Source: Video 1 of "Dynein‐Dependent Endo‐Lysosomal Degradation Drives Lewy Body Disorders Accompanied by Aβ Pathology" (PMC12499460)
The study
The authors culture primary mouse hippocampal neurons beneath hippocampal brain slices from 9-month-old wild-type or 5xFAD (Alzheimer's model) mice, and test how the slices affect organelles and α-synuclein fibrils in the neurons.

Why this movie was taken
It is the wild-type slice condition, paired with a 5xFAD slice movie. Neurons express CD63-pHluorin, a marker of multivesicular bodies (MVBs) carrying a pH-sensitive fluorescent protein that is dim in acidic compartments and brighter at neutral pH, as when an MVB opens to the outside. One panel, one channel in greyscale. The printed clock runs from 00:00 to 04:05, read as min:s, about 5 s per frame over 50 frames. No scale bar is visible.

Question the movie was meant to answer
Do CD63-pHluorin spots change in brightness or position over time in neurons cultured with wild-type slices, and if so where, how often and how?

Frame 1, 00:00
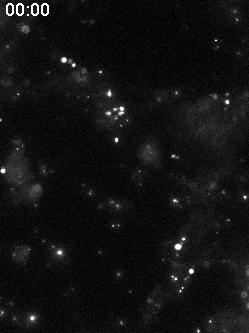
These are probably hippocampal neurons expressing CD63-pHluorin beneath a wild-type brain slice. CD63 is a tetraspanin that late endosomes sort into multivesicular bodies (MVBs), both on the outer membrane and on the small vesicles inside. From other work, the V-ATPase keeps the MVB lumen acidic, which quenches the lumen-facing pHluorin. An MVB can then fuse with a lysosome, where its cargo is degraded, or with the plasma membrane, where its lumen neutralises and its vesicles escape as exosomes. Fusion with the surface should therefore appear as a sudden flash at one spot, fading as CD63 spreads, vesicles leave or the membrane is re-internalised. Moving spots would instead suggest transport. The wild-type slice sets the baseline for comparison with 5xFAD tissue.

At the start, CD63 already gives a strong signal at scattered puncta, some single, some in short rows or tight clusters beside faint, soma-sized hazes. The hazes are probably cell bodies, with surface CD63 or out-of-focus signal. The bright puncta could be MVBs open to the outside, exosomes held at the surface, or compartments that are poorly acidified or rich in reporter. Properly acidified MVBs may be present but nearly invisible. One frame cannot show whether any spot is fusing; that needs changes in brightness over time.

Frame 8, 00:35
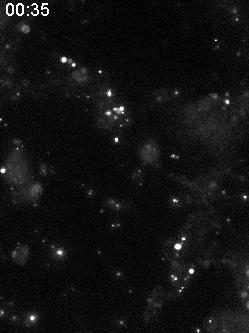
Most CD63-bearing compartments hold steady over these 35 s, and none flashes in place and then fades as an MVB opening to the surface should. The bright puncta keep their places and brightness, so they are more likely lasting structures (tethered or poorly acidified MVBs, or CD63-rich material held at the surface) than newly fused MVBs, though the brightest are clipped in the display, which would hide small changes. In HeLa cells a CD63 fusion signal lasts about 107 s on average (PMC5839777), so a typical event should span many frames. A lone spot that shows for one frame at 00:10, on dark ground above the cells, is a weak candidate: it could be a brief fusion or a particle crossing focus.

A few compartments do move. Above the left-hand cell body, a faint spot travels out along a straight line, reversing briefly, and by 00:30 is about half a cell-body length away; it is probably an endosome in an unseen neurite, or a vesicle held to one. On the small round body at lower left, a spot shifts around the upper right rim until 00:20, and another faint spot wanders beside the pair of puncta below the field's centre. In the upper-central cluster, one compartment shifts back and forth among stationary neighbours, which suggests confined jostling or weak tethering.

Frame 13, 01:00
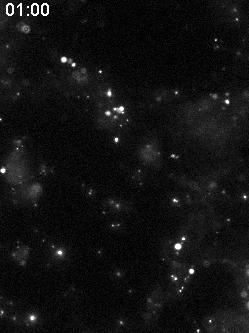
CD63 compartments remain largely anchored for another 25 s, and none shows a convincing flash and decay that would mark an MVB opening to the surface. The bright puncta now hold their places and approximate brightness for a full minute, which strengthens the reading of lasting, non-acidic or reporter-rich structures. It says little about properly acidified MVBs, which would stay dark until they fused.

The spot above the left-hand cell body turns round and comes back along the line it left by, dimming at 00:40 and reaching the cell's upper edge by 01:00. Going out and returning on one line suits an endosome moving both ways in a thin process, or a vesicle wandering along its surface, better than a freely drifting particle.

On the small round body at lower left, a spot shows at the lower margin, sharp at 00:45 and blurred by 01:00, as if moving in depth. Another lies on the right edge of the small cell body near the field's centre from 00:40. In the upper-central cluster, the mobile compartment is resolved below its bright neighbour at 00:50 and lies against its left side by 00:55, still without net progress. Contact alone does not show that the two membranes fuse.

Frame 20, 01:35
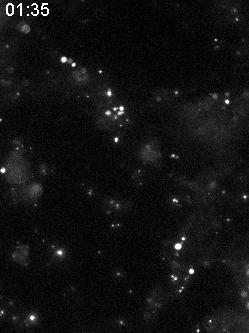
The CD63 compartments still show no clear flash and decay that would mark an MVB opening to the surface, and the bright puncta stay anchored with little change through 01:35. In the upper-central cluster, the mobile compartment shifts around its brightest neighbour, lying against its lower side at 01:05, smeared between neighbours around 01:20, and below it again at 01:35, where separate spots can be resolved. The two have therefore not merged, and the return again favours tethering or confinement.

The spot on the line above the left-hand cell body backs away a little, dim, by 01:05, then comes in again, sharpens at the cell's top at 01:25 and passes on to the outer flank by 01:35 while dimming. Its brightening comes as it moves, so focus explains it better than release. One path now joins the line outside the cell to the cell's edge, as for an endosome passing between a neurite and the soma, or a vesicle sliding along the outer surface.

On the small round body at lower left, the spot at the lower margin dims at 01:05 but is back from 01:10 to 01:30, shifting from side to side. It stays with the body, so it is probably an endosome beneath its membrane or a vesicle held loosely outside it, moving in and out of focus.

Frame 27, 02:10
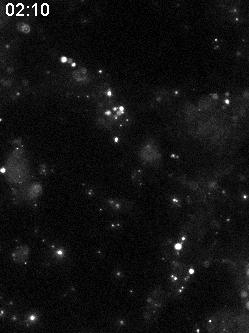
The bright CD63 compartments remain anchored for another 35 s, and none flashes and then fades as an MVB opening to the surface should. The lasting puncta now hold for more than two minutes, so most visible signal reports a stable pool, while acidified MVBs would still go unseen.

The wandering spot beside the central pair of puncta blurs from 01:40, seems to lie over the left-hand punctum around 01:50, then is sharp again just below the pair at 02:05 and farther out at 02:10. It has kept to this neighbourhood since the start, so its sharpening is a return to focus rather than a new MVB opening; it could be an endosome in a small process or a vesicle held loosely to the cell.

On the small round body at lower left, a spot shows on the right margin at 01:50 and steps down the rim to the lower right by 02:10, probably the one seen on the lower margin before. The spot on the left-hand cell's flank is a blur at 01:40 and gone by 01:45, so it most likely left focus. In the upper-central cluster, the mobile compartment lies to the left of its brightest neighbour at 01:45 and 02:00 and against its lower side by 02:05, consistent with loose tethering.

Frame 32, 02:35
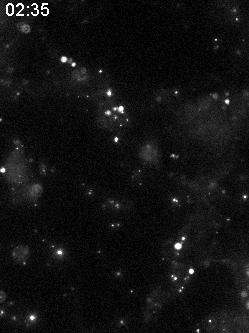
The CD63 compartments still produce no clear flash and decay, so this interval again shows no convincing MVB fusion with the surface, and the bright puncta stay anchored.

The clearest activity is at the small round body at lower left. A CD63 spot sits at its lower right margin until 02:15, appears higher on the right side at 02:20, then steps back down the rim to near its starting place by 02:35. If this is one spot, it follows the body's edge with reversals, probably as an endosome wandering just beneath the membrane or a vesicle loosely held outside it.

The spot beside the central pair moves back up level with the pair by 02:15 to 02:20, then dims into a blur; it has again wandered without escaping, and its fading comes with a change in focus. At 02:35 a faint, ring-like spot shows on the outer flank of the left-hand cell body, on the path the earlier spot had taken, so it may be the same compartment returning out of focus. A larger disc at the edge of the field below appears in that frame alone, as a loose particle drifting past would. In the upper-central cluster, the mobile compartment remains confined near its brightest neighbour.

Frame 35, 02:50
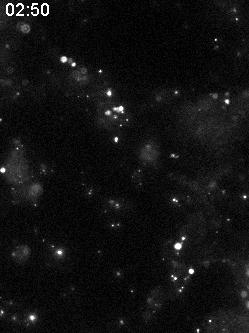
The CD63 compartments go another 15 s without a clear flash and decay, so there is still no convincing MVB fusion with the surface, and the bright puncta remain anchored.

At the small round body at lower left, the rim spot jumps from the lower margin to the right side by 02:40, then no sharp spot is left at 02:45, and by 02:50 a diffuse patch brightens the upper right face. The spot has probably moved out of focus over the body's curved surface; detachment or re-acidification would not explain the patch. Going up, down and up the rim again suits a vesicle loosely held outside the body, or an endosome wandering beneath its membrane, better than steady one-way motor transport. A second spot on the opposite margin stays sharp, so the body as a whole has not left focus.

The spot beside the central pair sharpens again just below the pair and stays there, and the disc at the edge of the field and the ring on the left-hand cell's flank are both gone by 02:40, consistent with passage out of focus. In the upper-central cluster, the mobile compartment shifts again and by 02:50 lies tight against the left side of its brightest neighbour, still confined.

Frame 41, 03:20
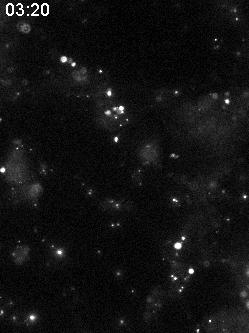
The CD63 compartments still show no clear flash and decay over these 30 s, so there is no convincing MVB fusion with the surface, and the bright puncta stay anchored.

A CD63 spot works its way along the outer flank of the left-hand cell body, on the side facing the rest of the field. It is a blur at 02:55, lies higher at 03:00 and 03:05, is lower at 03:10, blurs at 03:15, and is sharp and high again at 03:20. It keeps to the path along which a spot passed this cell earlier, and its steps reverse as in a random walk, so it is probably one compartment wandering along a process or the cell surface, with excursions out of focus. Its shifts in position argue against an MVB opening in place.

On the small round body at lower left, a blurred patch moves from the right side at 02:55 round the bottom to the lower left margin by 03:15. If it is the earlier spot, it is moving over the body's surface, somewhat out of focus. The spot beside the central pair stays just below it until 03:15, then blurs.

In the upper-central cluster, the mobile compartment moves from against its brightest neighbour to just below it, where the two are resolved at 03:10, then smears again by 03:20. They have stayed separate, and its motion remains confined.

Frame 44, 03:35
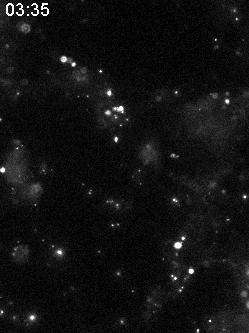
The CD63 compartments again show no clear flash and decay over these 15 s, so there is still no convincing MVB fusion with the surface, and the bright puncta stay anchored.

On the small round body at lower left, the moving spot climbs the left side: just below the lasting left-margin spot at 03:25, overlapping it at 03:30, which makes that spot look brighter, and clear above it by 03:35. The two spots meet and part, so the brief brightening is overlap rather than an MVB opening, and the mover is still following the body's surface.

The spot outside the left-hand cell body moves in toward the cell's top by 03:25, overlaps the fixed spots there at 03:30 and cannot be seen at 03:35, so it has gone back along its path and then out of focus or behind its neighbours. In the small group below the field's centre, the wandering spot comes up against the left-hand punctum as a blur at 03:25 and sharpens beside it into a short row by 03:35, with no burst in the punctum itself.

In the upper-central cluster, the mobile compartment moves to the left side of its brightest neighbour, where by 03:35 they form a nearly continuous row. It has visited this side before, which fits a loosely tethered compartment; their touching does not show fusion.

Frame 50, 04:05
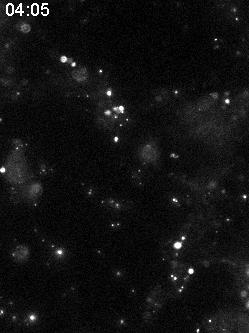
The CD63 compartments finish the recording without a clear flash and decay, so no convincing MVB fusion with the surface appears in these four minutes. The bright puncta remain anchored, as they have throughout.

In the upper-central cluster, the mobile compartment leaves the left side of its brightest neighbour, smears below it at 03:40, resolves there as a separate spot by 03:50, and is back toward the left by 04:05. Its repeated return with no net escape fits a loosely tethered compartment.

The wandering spots end much as they began. On the small round body at lower left, the mover sits on the upper left rim at 03:40, 03:50 and 03:55 and is out of sight by 04:00; it has gone about halfway round the body since 02:55. Beside the left-hand cell's top, a spot shows blurred at 03:45 and sharp at 04:05. In the group below the field's centre, the wanderer steps outward from the left-hand punctum by 04:00 without flaring, as it has repeatedly.

For this wild-type slice condition, if the match is right, visible CD63 is thus mostly a stable pool with a few compartments wandering along fixed local paths. Dim or very brief fusions, or any outside the focal plane, could have been missed.

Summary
Neurons sort CD63 into MVBs, whose acidic lumen quenches pHluorin. From other work, an MVB that fuses with the plasma membrane neutralises, so it should flash in place and then fade, over about 107 s on average in HeLa cells (PMC5839777). Here the bright CD63 puncta keep their places, with little change in brightness, from 00:00 to 04:05. They are probably poorly acidified or reporter-rich compartments, or CD63 material held at the surface, while healthy acidic MVBs may be present but dark.

A few compartments move throughout, each on its own local path. A spot at the left-hand cell runs out along a straight line (00:15–00:35), returns (by 01:00), passes the cell's top onto its flank (01:25–01:35), and later goes up and down the flank (02:55–03:30). Another follows the rim of the small round lower-left body, and a third wanders beside the central pair from the start to the end. In the upper-central cluster, one compartment shifts between below and left of its brightest neighbour, and the two are resolved again at 03:10 and 03:50, so they have not merged. These could be endosomes or loosely held external vesicles. None flares and decays in place.

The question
Partly. CD63-pHluorin spots change little with the wild-type slice, if the sample match is right. The bright puncta persist at 00:00, 01:00, 02:35, 03:20 and 04:05. Position changes come from the upper-central cluster and a handful of faint spots near cell bodies and the central group; these reverse often and mostly stay in their neighbourhoods. Their brightness changes accompany movement, overlap or focus shifts, so I count no convincing MVB fusions in four minutes. Isolated one-frame spots, such as one at 00:10, cannot be told from particles crossing focus. This does not establish a zero rate. In other unstimulated hippocampal cultures only 4 of 34 neurons showed events over 5 min (PMC7080514), so an empty field is unsurprising; dim or out-of-focus fusions could be missed, and the brightest puncta are clipped. Comparison with 5xFAD needs matched, quantified fields.

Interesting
1. The left-hand cell's spot keeps to one line, yet its direction reverses about as often as not and its spread grows with time like a random walk, with steps of up to about a quarter of the cell body's length in 5 s. It could be an endosome diffusing or pulled both ways in a thin neurite, or a vesicle sliding on its surface. The path is clear; that it is one spot across the gaps is likely, not certain. A neurite label, nocodazole and faster imaging would help.

2. A spot visits much of the rim of the small round lower-left body, and from 02:55 to 03:40 goes about halfway round. It is sharp at the edge and blurred over the face, as expected for motion over a curved surface. It could be an endosome beneath the membrane, or an external vesicle held loosely on a cell fragment. A membrane dye, z-stacks and an external acid wash, which should dim only exposed pHluorin, would separate these.

3. A faint isolated spot in the lower centre creeps about one spot-width one way against its stationary neighbours, mostly after 01:30. It could be slow transport, a moving process or a loose particle. The displacement is fairly certain, its cause is not.

4. Some bodies look ring-like, the clearest at upper left, where the ring and its brightness last from 00:00 to the end. They could be enlarged endosomes with CD63 on the outer membrane, swollen debris or defocused spots. Confidence is low. Focus series, LAMP1 staining, and ammonium chloride to unmask acidic compartments would help.

